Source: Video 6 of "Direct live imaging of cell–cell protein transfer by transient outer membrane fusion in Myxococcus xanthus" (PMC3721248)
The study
The authors film single live cells of the gliding soil bacterium Myxococcus xanthus to learn how outer membrane material might pass from one cell to another, using fluorescent proteins and a lipid dye.

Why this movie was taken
It belongs to the lipid dye experiments. Some cells were stained with DiO, a small green fluorescent dye that inserts into lipid membranes, then washed; they are filmed with cells that were not stained. Cells do not make DiO, so a stained cell holds a limited amount. The strain is not stated for this movie. Cells are on an agar pad. Left: phase contrast, showing all cells. Right: DiO fluorescence (green) of the same field. Pictures were taken every 30 s; no clock or scale bar is visible in the frames shown. The file number points to Video 6, but the figure reference in its caption seems wrong, so which figure panel it matches is not certain.

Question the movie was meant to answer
How is the green dye distributed among the cells over time, and does this relate to how the cells move and touch?

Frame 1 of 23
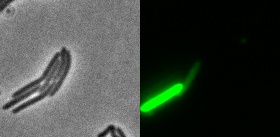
Myxococcus xanthus is a flexible, rod-shaped, Gram-negative predator that moves over surfaces in groups. From other work, it moves with two engines: type IV pili that extend from the leading pole and pull, and Agl-Glt gliding complexes that push against the surface along the cell body. Cells periodically reverse by swapping their leading and lagging poles. Neighbours can also exchange outer membrane lipids and lipoproteins, which in other studies requires the surface proteins TraA and TraB on both partners. DiO sits in lipid and cannot be made by the cell, so any dye that an unstained cell gains must come from elsewhere, and a donor's supply is finite. The movie can therefore test whether dye spreads through contact and what form that contact takes.

At the start, several rods lie side by side in a bent raft, pressed flank to flank. Nearly all the dye is in one cell on the raft's tail side. A dim stretch continues from its inner pole into the raft, probably a touching neighbour that holds a little DiO, either already received or left from weak staining. The other raft cells show almost none, although glare from the donor could hide low levels right beside it. Contact is thus already extensive while the dye remains very unequal.

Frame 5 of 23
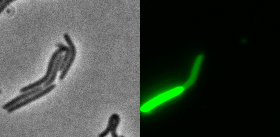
The neighbour touching the donor's inner pole is gaining dye. Its DiO signal roughly doubles along all of its visible length, while a faint, isolated spot elsewhere stays about the same, so a change in exposure is unlikely. The first four pictures are one repeated picture, so the rise took somewhere between 30 s and two minutes. Because the cell cannot make DiO, this supports transfer from the donor, although its initial dye could still include weak staining. The even rise suggests that dye enters at the contact and spreads through the membrane within the sampling time, probably by lateral diffusion; in other work the outer membrane of this species is highly fluid (PMC12045341). The donor is too bright on this display to measure its loss.

Meanwhile the raft is shearing. Outer cells slide past one another, one pushing its pole out at the head, and a gap opens between flanks, but the donor and recipient stay joined. The flanking cell whose inner end reaches past the donor shows no comparable signal there, so touching alone has not yet produced visible transfer, perhaps because contact is too brief or looser.

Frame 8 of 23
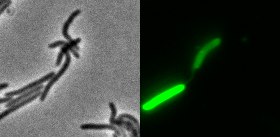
The labelled pair is being pulled apart, and as their bodies separate a thin DiO-bearing thread stays stretched between the donor's inner pole and the recipient's trailing pole. The recipient glides away with the raft while the donor hardly moves. The thread spans the widening gap before any cell body lies there, so it is probably a membrane tube drawn out from the site where dye had passed. Fusion of the two outer membranes would explain both the earlier transfer and a tube that lengthens under tension, but a dye-marked slime trail or a tube made earlier remains possible. The thread is longest and faint at the end.

The recipient keeps its dye but shows no clear further gain, so these frames do not reveal whether dye travels along the tube. Meanwhile the raft cells pile up, and one unlabelled cell glides back toward the donor, passing the thread. Neighbours sliding beside the donor still show no obvious dye, although glare could hide small amounts.

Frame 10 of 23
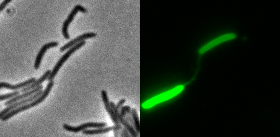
The labelled pair is moving further apart but has not come undone: within a minute the DiO thread roughly doubles, to about a cell length, as the recipient glides off and the donor stays put. The thread does not fade as it stretches but becomes easier to see, so lipid and dye are probably flowing into it from one or both cells, as expected of a membrane tube drawn from joined outer membranes; a focus change could add to this. The thread kinks, then curves, and its donor-side part shifts sideways as unlabelled cells glide past. That favours a flexible tether over a fixed slime trail, although its far end still roughly follows the recipient's recent path.

The pile-up is dispersing. One unlabelled cell leaves the raft and comes alongside the recipient, while another slides back along the raft. Neither shows clear dye, nor do the cells leaving the pile, so brief contact still gives no detectable transfer beside the glare. The recipient's signal is up by about a tenth by the second step, but it has just come out from under overlapping cells, so this alone is not a clear gain.

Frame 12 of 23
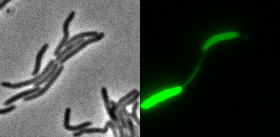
The DiO thread brightens from its donor end while the recipient slows to a crawl. At the first step the donor-side part is already two to three times brighter than the rest, and by the second the bright stretch covers about half of the thread. Membrane or dye is therefore probably being added from the donor's side. Free lipid should even out quickly over so short a path, so the step in brightness suggests a thicker stretch or several tubes lying together, perhaps gathered by passing cells, more than an advancing front of dye.

The thread also pulls out of its kink into a smoother arc while the end-to-end distance grows a little. A slime trail left on the agar should keep its old course, so this further supports a flexible tether held at both poles, probably a membrane tube, although raft cells advancing along it may also push it aside.

The recipient's DiO is flat across its width and does not peak at the centre, as expected of dye in the envelope. Its signal stays level over these steps, so the brighter thread does not prove flow into it. Unlabelled cells bundle against the recipient, another swings in beside its trailing pole, and one slides backward past the donor. None shows obvious dye, though glare would hide a weak signal.

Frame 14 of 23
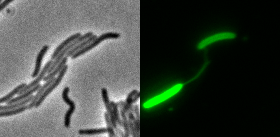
The DiO thread survives, but its path is now being set by moving neighbours. The recipient stops moving away and backs up by about a tenth of its length, while the thread goes from a smooth arc to a sharp elbow. The elbow sits at the poles of the unlabelled raft cells next to the gap, so those cells are probably pushing or snagging a flexible tether; elastic recoil alone should keep the thread straight. The thread is bright from the donor to the elbow and about three times dimmer beyond it, so its donor-side part probably holds more membrane. The retreat is more likely a reversal or drag by neighbours. The thread now meets the recipient slightly in from its trailing pole, so it may join the flank or pass beneath it.

The recipient is slowly gaining: its signal is now about a fifth higher than just after the pair separated, while the donor's glow has faded. Dye passing along the thread would explain both, but bleaching could also dim the donor.

Meanwhile unlabelled cells crowd back around the donor without visibly brightening through its glare. A faint DiO speck emerges beside the donor and shifts away with a neighbour's pole; it could be a shed vesicle or membrane fragment.

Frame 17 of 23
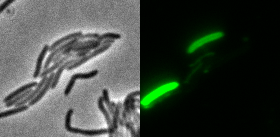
The tether linking the labelled pair is breaking up, and probably by shear rather than overstretching. Its donor-side half first splits lengthwise into two faint, separate strands, and by the end only fragments lie between the cells, with no clear link to either pole, though a link too dim to see may remain. The strands may be torn pieces, but two tubes lying together would also explain why this half was the brighter one. Meanwhile the recipient backs up by about a quarter of its length, narrowing the gap, while unlabelled cells glide through it. The recipient keeps its DiO, so the dye is held in its own envelope and does not depend on a continuing link.

The DiO speck is now clearly travelling at the trailing pole of a cell gliding headward from the donor's flank, which supports a membrane scrap or vesicle stuck to it. That carrier also glows weakly along its whole visible length, at about a twentieth of the recipient's level, whereas an isolated cell nearby is no brighter than the agar. The carrier probably took up a little DiO while lying against the donor, although glare hid any stain it had before.

Beside the donor, a dim, edged band appears in the last frame where a neighbour lies along its flank. This could be another transfer, but one frame cannot exclude scattered glare.

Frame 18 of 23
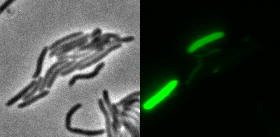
The broken tether no longer holds the pair, and its pieces are now carried by neighbours. The recipient has stopped backing up and keeps its DiO, while an upper thread fragment shifts headward through the gap, probably dragged by gliding cells. The lower strand stays almost in place, short of the donor's pole, and may still meet the upper piece at a bend, so the tether could have broken mainly at its ends.

The DiO scrap advances with the trailing pole of its headward-gliding carrier. The weak, cell-length glow moves forward with that same body, as expected of dye in its envelope, either received at the donor's flank or left from weak staining. The glow is now wider than one cell, so a neighbour alongside may carry a little dye too.

The donor straightens and pivots slightly as cells beside it glide past. The edged band along its flank has largely gone, with no cell of that brightness seen moving away, so scattered glare or briefly adhering material remains more likely than a second strong transfer; a weak one would be hard to see here.

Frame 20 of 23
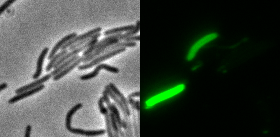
The last linking material is being swept away by cell traffic, leaving DiO at three levels: the donor, the recipient and weakly lit neighbours. The lower strand holds its shape at the first step, then collapses into short, brighter pieces near the recipient's trailing pole; loss of tension and recoil, or crumpling by neighbours, would explain this. The upper fragment is displaced headward and then drawn into a longer curve reaching the faint, fixed spot there, probably because moving cells drag one end. It could also be a new thread from the recipient's flank, but no clear attachment shows.

The weak glow now spans at least two cells side by side near the carrier. They are far enough from both bright cells to rule out glare, so low-level DiO is shared more widely than the single bright recipient suggests. It is not universal: a raft cell at the gap and an isolated cell beside the carrier stay almost as dark as the agar. The recipient bends and backs slightly toward the donor; it has kept its dye and even gained slightly since the tether broke.

Unlabelled cells slide tailward along the donor, which pivots as another takes its place, probably levered by it. The scrap stays with its carrier's trailing pole. In the separate cell group a new speck joins a faint, diffuse glow, and those cells have not touched this donor in view, so some weak label may be residual stain or come from elsewhere.

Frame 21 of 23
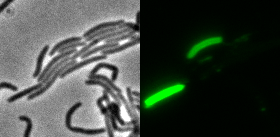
The broken tether material is being swept along and crumpled by gliding cells, while most DiO stays in the two bright envelopes. The piece near the recipient's trailing pole shifts headward along its flank. The long upper curve collapses into a short, uneven patch ahead of its head pole, as expected of slack membrane with loose ends. A faint trace still joins the patch to that pole, so it may remain attached. The recipient straightens and turns into line with the realigning raft, without a clear change in signal.

The weakly lit cells part. One continues headward, while a second, matching the carrier in length and glow, has moved tailward by about half its length, so the carrier has probably reversed. The scrap moves less than that body and now sits partway along it, as expected of a fragment stuck to the surface that slips along the cell. The glow travels with each body, which again places this dye in the cells' envelopes.

The donor stays in place as unlabelled neighbours exchange sides, none brightening clearly through its glare. Dim streaks reach into the gap, probably leftover fragments or fresh strands. In the separate group, the speck moves toward the raft as cells advance, so it is probably being carried too.

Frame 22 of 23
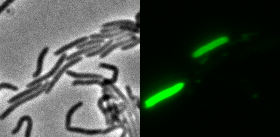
The raft is splitting by direction of travel, and its DiO splits with it. The recipient straightens and glides headward by about a sixth of its length, without a clear change in signal, and one weakly lit cell also keeps moving headward. Several cells slide tailward instead, among them the probable carrier, still weakly lit, and an unlabelled cell along the donor's flank. Another cell now spans the gap, its ends close to both the donor and the recipient's trailing pole, yet it shows no dye above the glare around it. Bridging two labelled cells briefly is therefore not enough for strong transfer, though weak transfer could be hidden.

The patch ahead of the recipient moves slightly headward, and a dim trace still runs from it to the recipient's pole, so the patch may still be attached or simply be dragged along. The scrap rides tailward on the flank of the probable carrier, keeping about the same position along that body, as expected of stuck membrane. The separate group's speck advances with its cells, which now reach the raft's edge, so motility also disperses membrane debris between groups.

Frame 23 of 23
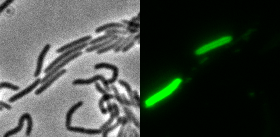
The raft's last contacts with the donor are loosening, and DiO ends up in two bright envelopes, a few weakly lit cells, and scraps that gliding cells carry off. The unlabelled cell along the donor's outer flank has gone and another slides tailward from the gap, leaving the donor's sides almost bare. None of the cells leaving the donor now is bright, so flank contact can end without a transfer like the recipient's, though a weak one would be lost in the glare. The donor stays put, but its freed inner pole swings and bends.

The recipient creeps further headward and keeps its DiO. The patch ahead of it stretches headward, and a trace still reaches its pole, so this membrane has followed the recipient for three frames and is probably attached. A speck in the gap, probably the scrap, continues tailward with its carrier and reaches the donor's inner pole, while a different fleck beside the recipient moves headward. A weak glow ahead still marks a cell moving headward.

In the separate group, one cell that reached toward the raft has withdrawn, so that contact was brief; another there shows a weak, cell-length glow.

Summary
*Myxococcus xanthus* cells glide in rafts, where outer membranes touch and sometimes exchange lipid. Since cells cannot make DiO, a gain points to membrane material from elsewhere. Times assume 30 s per frame; the first four pictures are identical, so times from the start may be up to 1.5 min too long.

At first one cell holds nearly all the dye, and a neighbour touching its inner pole holds a little. By the 2 min frame that neighbour is about twice as bright along its length, probably because dye enters at the contact and spreads by lateral diffusion in the envelope. By 3.5 min the recipient glides away and a DiO-bearing thread, probably an outer membrane tube, stretches between the pair, reaching about a cell length by 4.5 min. By 5.5 min the thread's donor-side half has brightened two- to threefold, and by 6.5 min passing cells bend it sharply.

At 7.5 min that half splits into two strands, and by 8 min the thread is in fragments, probably sheared by cells gliding through the gap. The recipient's signal has meanwhile crept up, about 40% in all between 3.5 and 11 min. From 7 min cells leaving the donor's side carry a weak glow along their length, and cell traffic carries the scraps away.

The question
The movie answers partly. DiO spreads in very unequal steps: one cell touching the donor's pole gains strongly (frames 1 to 5), at least two raft cells carry about a twentieth of its level (frames 15 to 23), and others at the gap stay dark. Contact therefore seems to allow transfer without guaranteeing it, and the strong transfer probably involved outer membrane fusion, because separation drew out a thread from the same site (frames 8 to 12). Movement brings partners together, pulls them apart and scatters membrane scraps (frames 16 to 23).

The start of transfer was missed, and the bright recipient and the weak cells may have been slightly stained beforehand; weak glow also occurs in a separate group that did not touch this donor in view. The donor's glow fades by about a quarter, but saturation and bleaching prevent reading this as its loss. Flow along the thread was not shown: the recipient keeps gaining slightly after the break.

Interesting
1. Transfer is graded among touching neighbours. Partners may differ in TraA/TraB level or engagement, in contact time, or in contact at the pole or flank. In other work TraA and TraB are needed in both partners (PMC3325183). The grading is clear here, its cause a guess. Test by pairing stained cells with wild-type, *traA* and *traB* recipients, measuring contact time and site with an unsaturated donor.

2. The thread lengthens without fading, brightens from the donor end, then splits lengthwise there. This suggests a pliable bundle of tubes fed with membrane mainly from the donor. A tether is likely; its continuity with both cells is less certain. Test by bleaching part of the thread or one cell and watching recovery, and by correlative cryo-electron tomography.

3. The cell that carries a scrap also glows weakly along its length, and the glow probably follows it when it reverses. It may have gained dye by flank contact with the donor or from the scrap itself. The glow is clear, its source weak, since residual stain would look the same. Test by imaging recipients before contact, and by adding purified DiO-labelled vesicles or fragments to unstained wild-type and *traA* cells.

